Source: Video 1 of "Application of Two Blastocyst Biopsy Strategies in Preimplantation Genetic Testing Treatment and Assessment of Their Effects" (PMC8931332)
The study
The authors compare two ways of taking trophectoderm (TE, outer blastocyst) cells from human ICSI embryos for genetic testing by sequencing. In Strategy A a laser opens the zona pellucida (ZP, the embryo's coat) at the cleavage stage on day 3, and biopsy follows at the hatching blastocyst stage on day 5 or 6. Strategy B has no day 3 opening.

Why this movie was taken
It demonstrates the Strategy A technique. It appears to be unstained transmitted-light video through a micromanipulation microscope; no fluorescent marker is described. It opens on a cleavage-stage embryo and ends at a visibly different magnification, so it is probably edited from separate days. Per the methods, the holding pipette is at 9 o'clock (left), the biopsy pipette at 3 o'clock (right), and the laser delivers 500-µs pulses. The small coloured circles on screen are probably laser aiming marks (not explained). No clock or scale bar is visible in the supplied frames; the frame interval is not stated and many frames are repeats.

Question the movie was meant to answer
How are the embryo, its ZP and its cells handled in this biopsy strategy, and how do they look during and after it?

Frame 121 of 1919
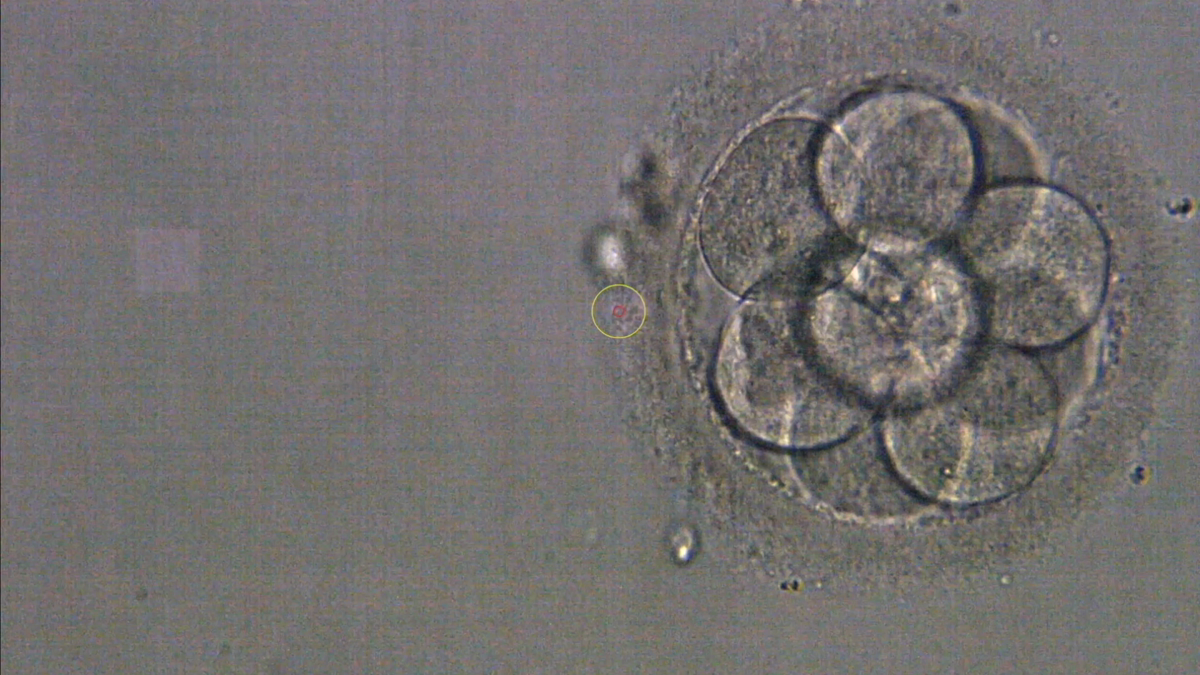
This human embryo is at the cleavage stage, living on stored egg material and its newly activated genome while it divides without growing. About eight blastomeres can be made out, some overlapping in depth, which fits the day 3 stated on the opening card. Each is still round with a sharp outline, so the cells have not compacted: E-cadherin adhesion has yet to flatten them against one another. They are similar in size with little obvious fragmentation, suggesting fairly even divisions.

Around them lies the zona pellucida, a thick glycoprotein coat that holds the loosely attached cells together. It appears as a broad, grainy ring with no visible breach; the small bodies stuck outside are probably remnants of cumulus cells. Normally the embryo compacts, its outer cells become trophectoderm, and that epithelium pumps fluid into a cavity. The expanding blastocyst then thins the zona and hatches.

The card announces that the zona will be drilled with lasers, so that trophectoderm can later herniate through a chosen gap and be sampled, leaving the inner cell mass, the source of the fetus, undisturbed. The probable laser mark sits at the zona's outer edge, clear of the blastomeres. Heat must dissolve the coat without harming the cells, and a gap between zona and round blastomeres would give some safety margin.

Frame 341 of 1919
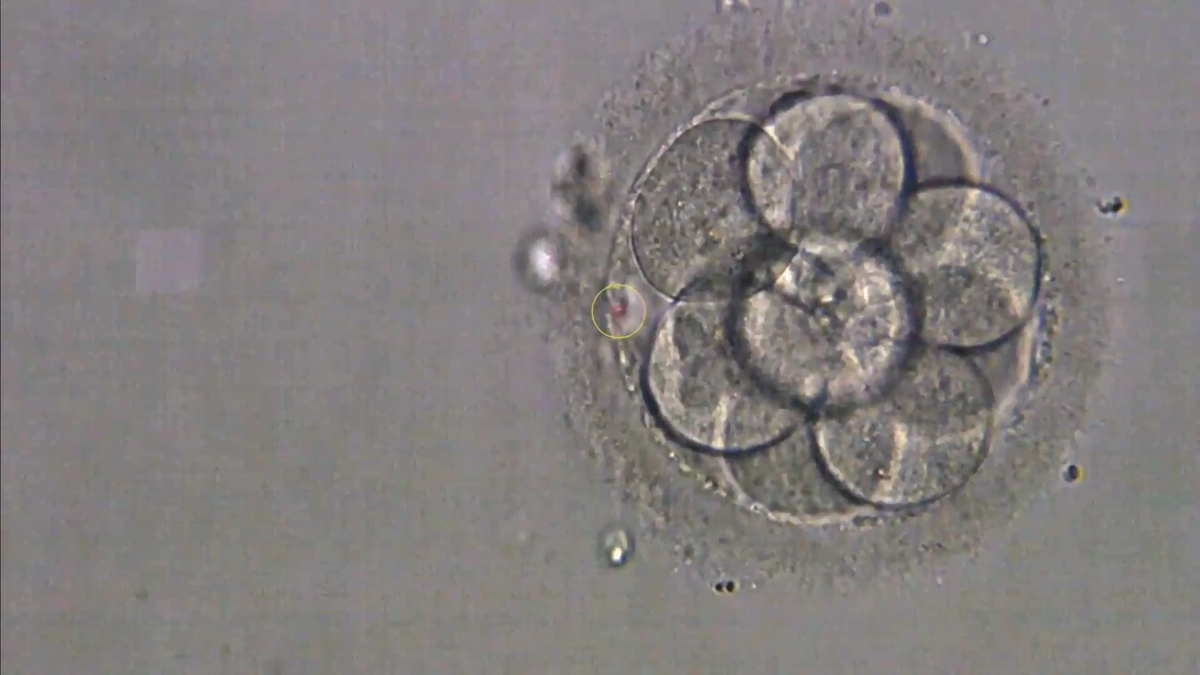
The zona is being worked from outside to inside along one narrow line, probably by successive laser pulses. The embryo is shifted in short steps past the fixed mark, so the target passes from the coat's outer edge to its inner border, where it then holds. As the target arrives there, the inner border is displaced outward by roughly a tenth of the coat's thickness and a pale patch of perivitelline fluid brightens just inside it. Both changes stay put while the target rests there, and the coat elsewhere does not move, so the zona matrix has probably been altered locally, although a complete breach cannot be confirmed. In clinical systems, infrared pulses heat water and dissolve the glycoprotein locally, and a zona opening is often cut inward from the outer surface in this way (PMC11854799); no pulse is directly visible here.

The target faces the notch between two neighbouring blastomeres, where perivitelline fluid separates the coat from the membranes and so limits their heating. These cells stay round, sharply outlined and in the same arrangement, with no visible blebbing, shrinkage or lysis. That argues against gross thermal injury, but cannot exclude subtler stress. The zona still holds the uncompacted cells together, and none herniates through the weakened site.

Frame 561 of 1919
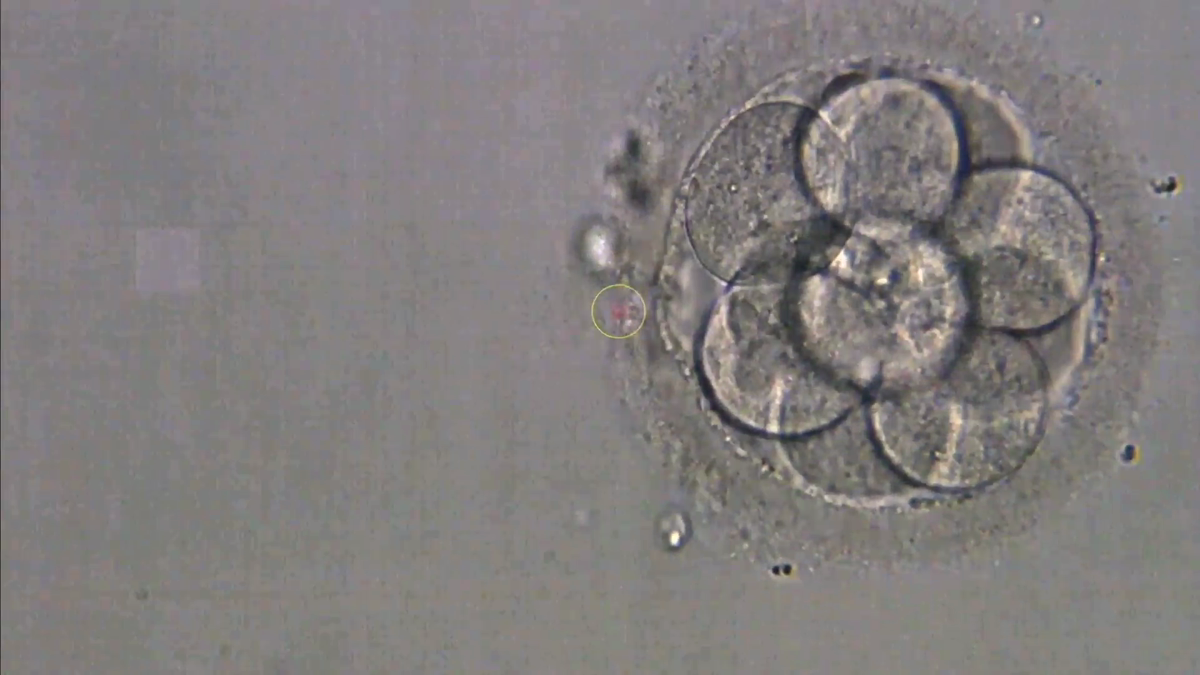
The zona remains the only structure being worked on, and the coat at the target is losing its integrity. The embryo is first repositioned so that the aim slides along the inner border by about half the coat's thickness; there, too, the border is displaced outward as the aim arrives. The aim then steps back out through the coat and, after one quick shift along it, rests near the outer edge beside the adherent bodies. This second line next to the first fits pulses widening an opening, though no pulse is visible.

Along the treated stretch the inner border is no longer one smooth line. A thin dark gap separates two offset ends, one of them displaced toward the outside, and fluid fills the widened space between it and the nearest blastomeres. The grain of the outer coat also fades along the aim's path. The untreated zona on either side keeps its position and texture, so a general focus change explains this poorly. A full-depth channel is still not shown.

The blastomeres travel with the zona as one unit, stay round, and keep their neighbours. None divides, shrinks, blebs or herniates, so there is no visible heat injury or loss of the coat's support.

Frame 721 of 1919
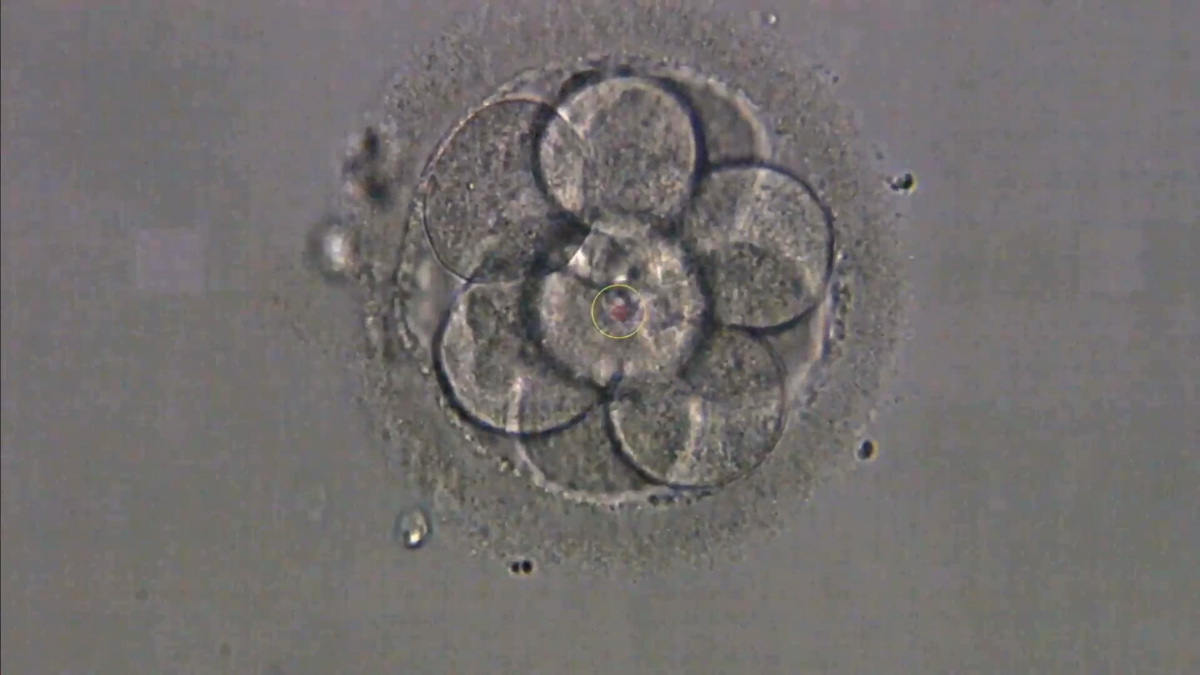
The zona work appears to pause here, with the embryo's cells still intact. The coat first makes one more short pass under the aim, inward and back to its outer edge. The whole embryo is then moved quickly until the mark lies over the central blastomere, where it stays with only slight drift. A laser pulse there could lyse the cell, yet its outline and granular cytoplasm persist, so the mark is probably idle while the embryo is centred for inspection.

With the aim gone, the treated zona is seen to be thinner than before, by roughly a third to a half: its outer grain has receded and its inner border is offset across a narrow dark cleft. Neighbouring and opposite zona remain thick and grainy. The coat has therefore been locally drilled, but whether the cleft runs right through cannot be told from this view. The absence of herniation cannot settle it: at this stage there is no fluid-filled cavity to push cells outward, and round blastomeres are much wider than a typical laser slit. An opening made now would matter mainly later, once trophectoderm pumps fluid and the blastocyst expands. No blastomere divides or begins compaction.

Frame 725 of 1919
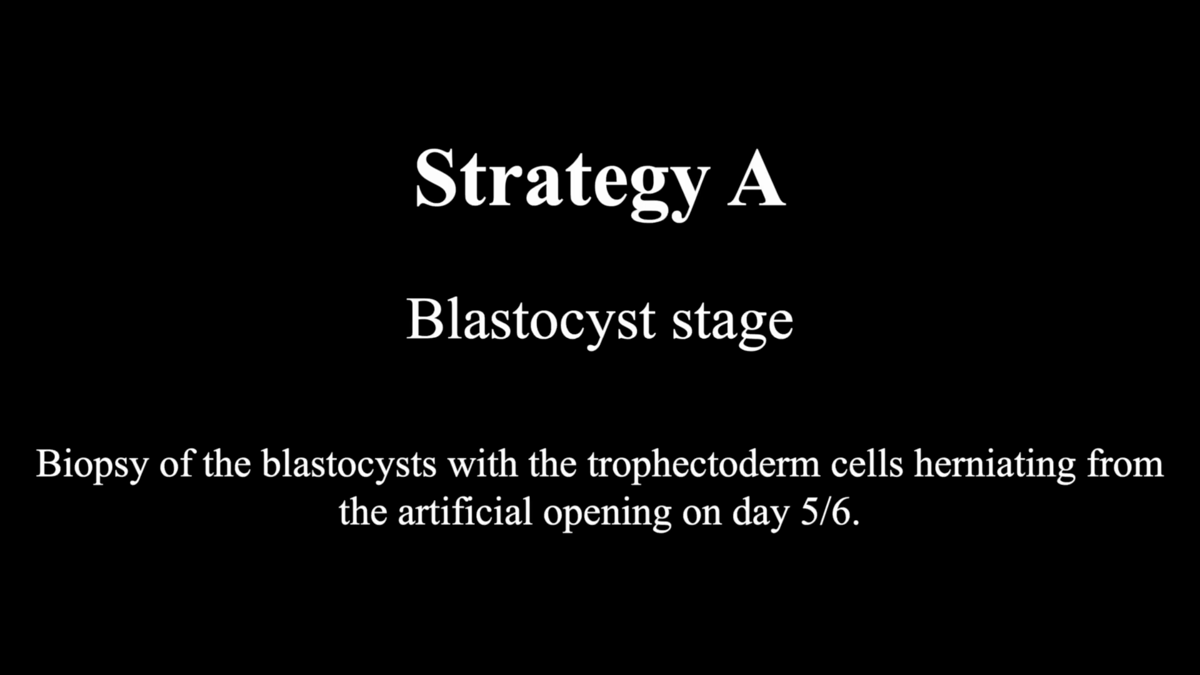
No living embryo is in view now: a title card cuts from cleavage to the blastocyst stage, skipping two to three days of development. In human embryos generally, that gap covers further divisions, compaction, and the split into trophectoderm and inner cell mass. The trophectoderm seals itself with tight junctions and draws in water by pumping sodium, so the cavity swells and presses the epithelium against the zona. None of this is shown here.

The card says biopsy is done on trophectoderm "herniating from the artificial opening". That supports reading the day 3 passes as zona opening, though it does not prove that this embryo's coat was breached then. It also fits cavity pressure, absent at cleavage, as the probable driver of herniation, perhaps with help from the trophectoderm cells' own contractions and growth. The next embryo may not be the same one, so its condition cannot simply be credited to the blastomeres seen earlier.

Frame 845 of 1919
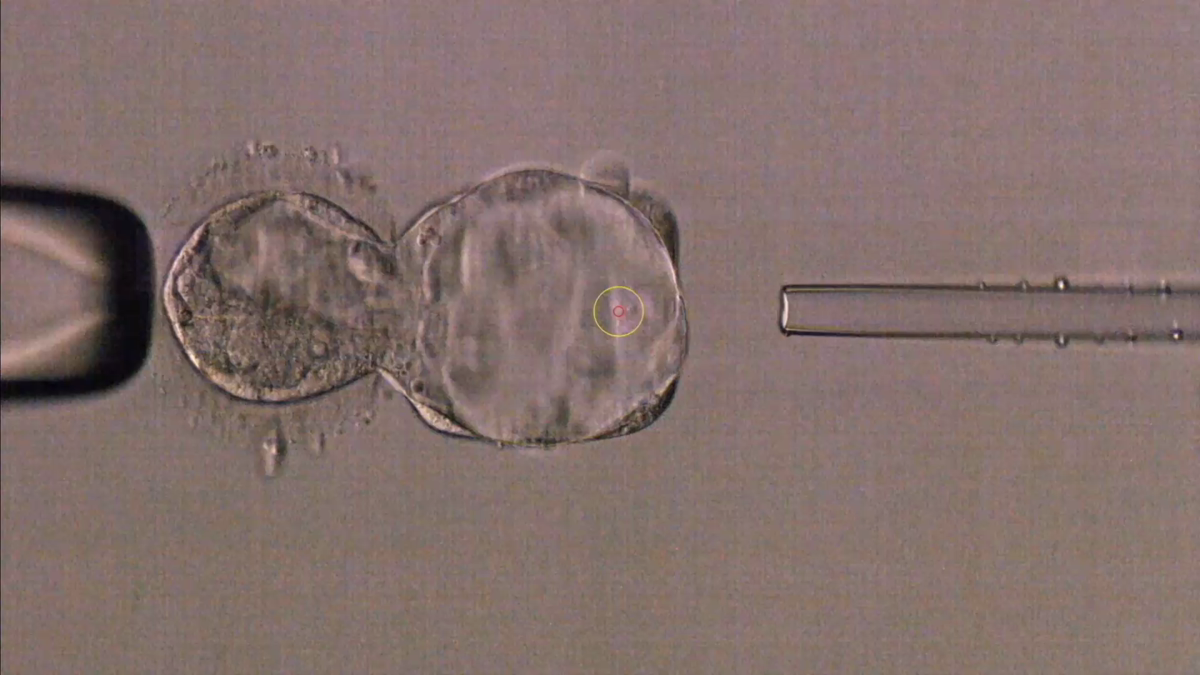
Trophectoderm has herniated through a narrow gap in the zona, giving this blastocyst a figure-eight shape. One lobe remains inside the coat, ringed by adherent remnants, while the larger lobe bulges freely toward the biopsy pipette. The tight waist marks the opening and shows that the rest of the zona still constrains the embryo. In other laboratories, zona openings of about 10 µm made on day 4 give such eight-shaped blastocysts (PMC11854799). Its position fits the planned day 3 opening, but neither its origin nor this embryo's identity can be confirmed.

The herniated lobe has a broad, clear interior bounded by a very thin wall with a few thicker, grainy cell bodies. That is how stretched, squamous trophectoderm looks around fluid, so the epithelium is probably still sealed and holding pressure from its sodium-driven water uptake. A smooth, pale sphere already sits on its outer surface, beside a thick cell at the lobe's shoulder; it could be a bleb or an extruded fragment.

The enclosed lobe is grainier, especially on one side; this could be inner cell mass or trophectoderm seen face-on. If it is inner cell mass, the exposed lobe offers cells away from it. The pipette has not touched the embryo, and no cells have been taken.

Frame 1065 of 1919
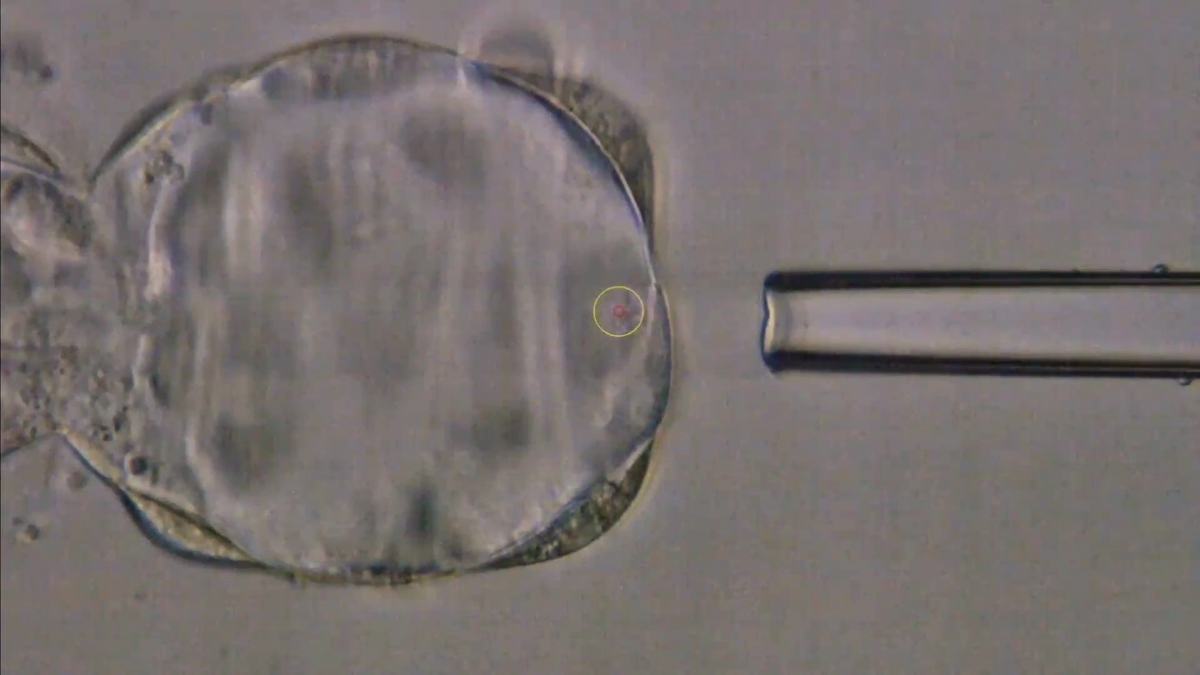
The blastocyst stays expanded and herniated while it is set up for sampling. Its outline, waist and cell arrangement match before and after a magnification change, so the larger lobe is not growth. The embryo shifts slightly as a whole and the biopsy pipette nears the free trophectoderm without touching it.

The closer view shows how the wall is built. Between thicker, grainy cell bodies, the trophectoderm is drawn into very thin sheets. The cavity lining curves smoothly beneath these bodies, which bulge outward, as expected if fluid pressure stretches a sealed epithelium from inside. The dim patches across the lobe are probably out-of-focus cell bodies on its near or far wall. The pale sphere stays beside the same thick cell, nearly free of granules and unchanged in relative size, so it is not a response to the pipette.

At the waist, grainy cellular material continues through the zona opening, and short stretches of cavity lining run across it. Whether fluid passes freely between the lobes is unclear, and inner cell mass near the neck cannot be excluded. The pipette faces the pole farthest from there.

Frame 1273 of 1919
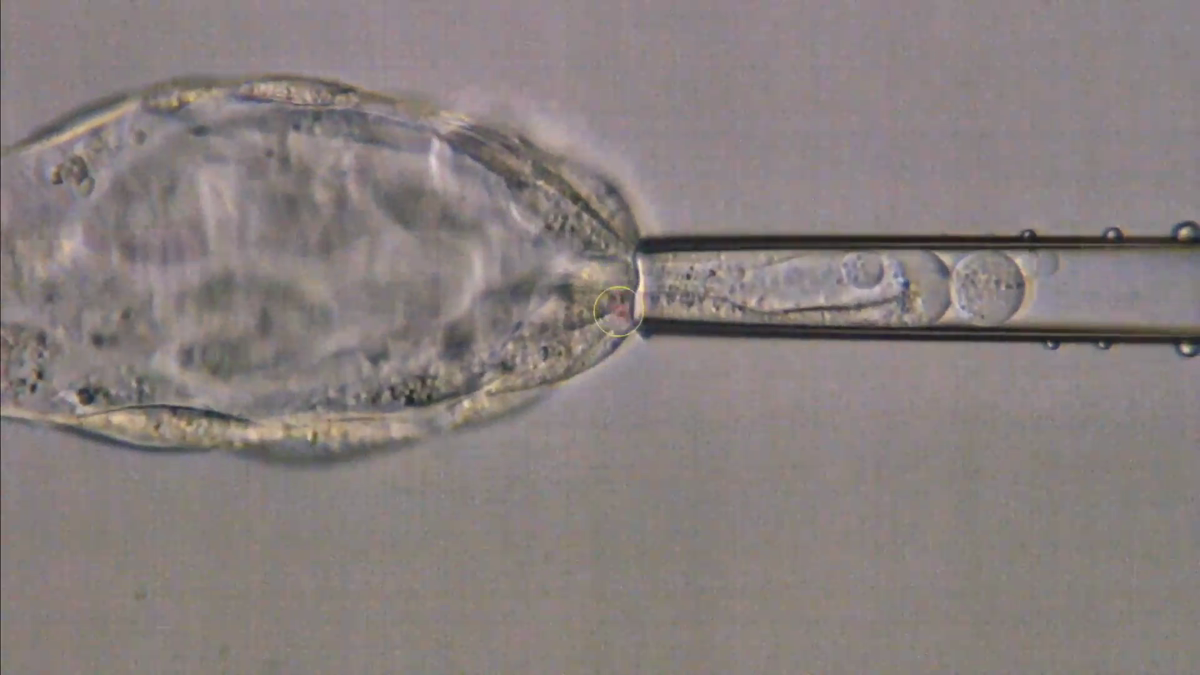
The trophectoderm is being drawn into the biopsy pipette, and in the process the blastocyst loses its turgor. Suction first pulls a short cap, then a longer tongue, from the pole facing the pipette; the cavity lining bends in with it while the lobe stays round. Then, in one sudden event, the tongue jumps deeper and turns granular while the lobe narrows by about a fifth. It goes on narrowing more slowly, to nearly a third in all. Its wall becomes thicker, grainier and wrinkled. This fits fluid escaping through a torn junction or punctured cell, letting the stretched epithelium recoil, and it supports the earlier reading of a sealed, pressurised cavity. The tongue's jump makes tearing under suction a likely cause, but an unseen laser pulse could also have opened the leak.

The tongue now holds granular cytoplasm, a folded membrane and rounded bodies ahead of it, probably blebs or loosened cells or fragments, so some sampled cells may be damaged. Tissue still runs unbroken through the pipette mouth, and the remaining lobe tapers toward it under tension. The aim has reached that bridge, a likely cutting site, but no cells have visibly been severed.

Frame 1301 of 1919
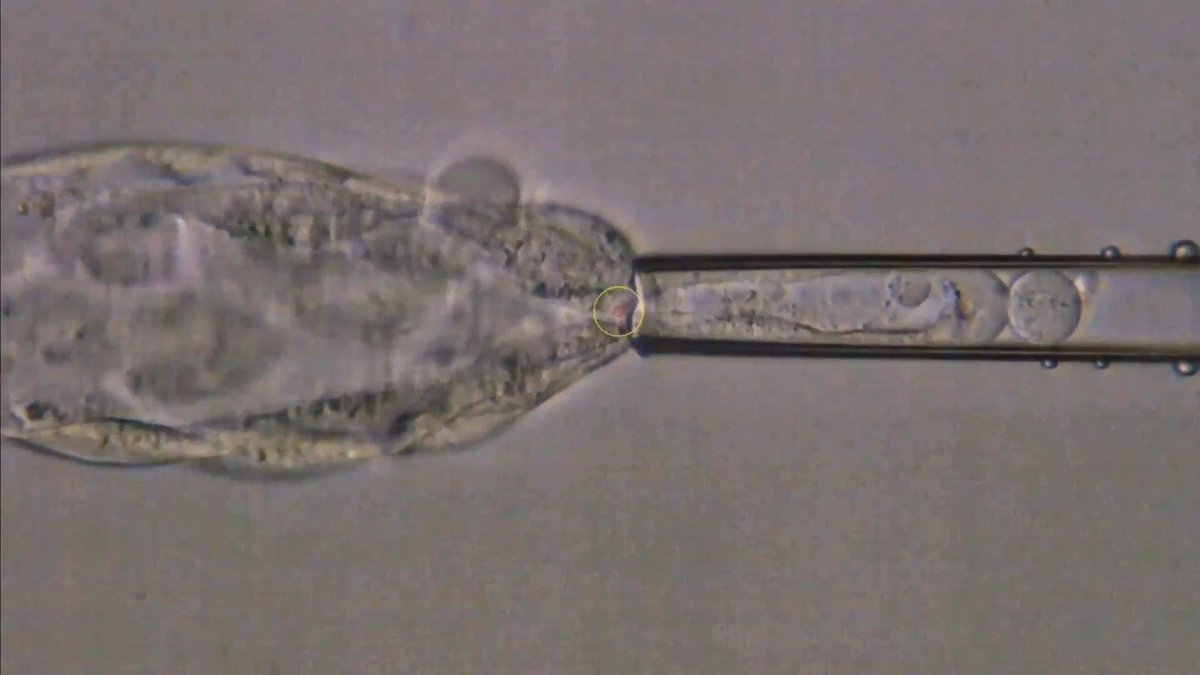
The trophectoderm lobe keeps deflating, slowly now, narrowing by roughly another tenth while its wall thickens and crumples near the pipette. This fits continued fluid loss through the earlier leak, with the released epithelium recoiling; pull from the pipette also narrows it. The cavity lining now tapers into the mouth, so tension is still passing along an unbroken bridge.

On the lobe's flank near the pipette, the smooth, pale sphere seen on the intact blastocyst comes back into focus. It sits beside the same thick cell and has about the same size as before aspiration, so neither suction nor a laser pulse created it. It is probably a bleb, where membrane has come away from its actin cortex and filled with organelle-poor cytoplasm, or a fragment shed earlier. Its survival through the collapse shows that it is firmly attached, but says little about the health of the cell beneath.

The sampled tongue slides deeper with its folds and rounded bodies keeping their order, which indicates stretching or added tissue rather than release. The aim stays on the bridge, but no cells have been severed.

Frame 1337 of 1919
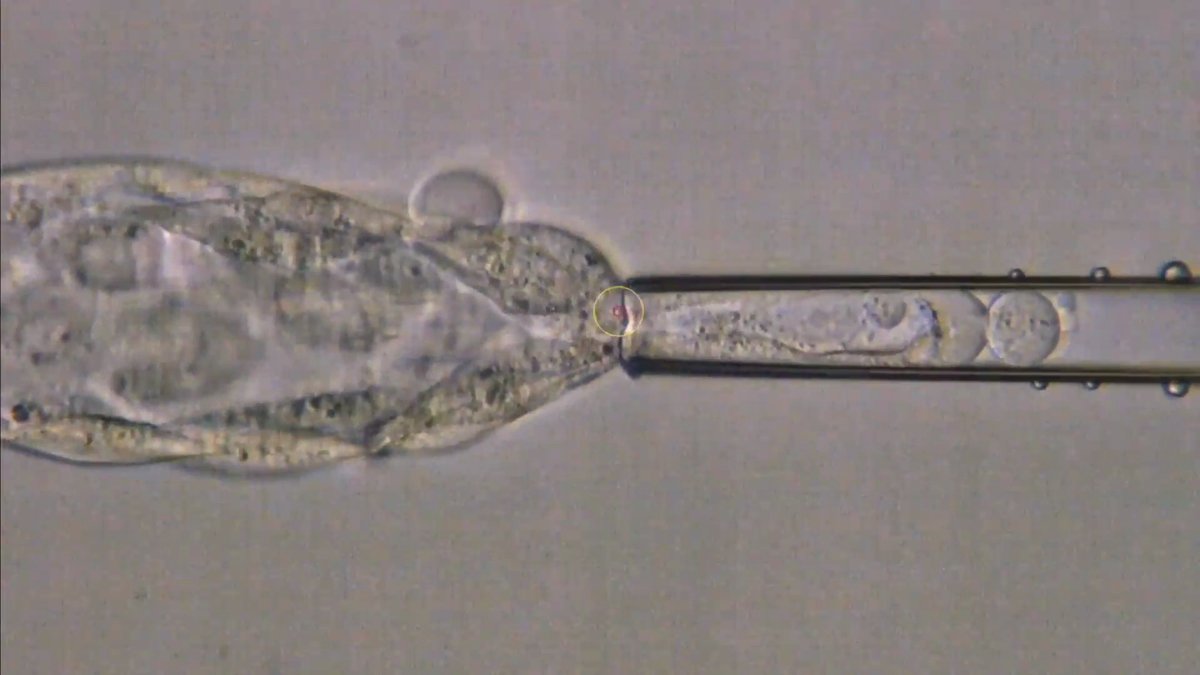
The sampled trophectoderm is still joined to the blastocyst and pulls back like one elastic sheet. The tongue creeps slightly deeper at first, then slips abruptly back toward the mouth, its folds and rounded bodies keeping their order, as the embryo shifts away from the pipette. Tissue freed by a cut would no longer follow the embryo, so the bridge is probably holding, perhaps with suction eased or tension overcoming it. A laser pulse at the aim cannot be excluded, but no gap appears.

A plump, granular cell beside the mouth now has a clear outline, and the cavity lining converges there as taut lines between thickened walls. The lobe is only slightly narrower, so deflation is nearly over or is being masked by refocusing.

The pale sphere has not enlarged. In sharper focus it is a smooth dome resting on the trophectoderm, nearly free of granules, which still fits a bleb. Its stable size argues against rapid swelling, but does not show that its cell is healthy.

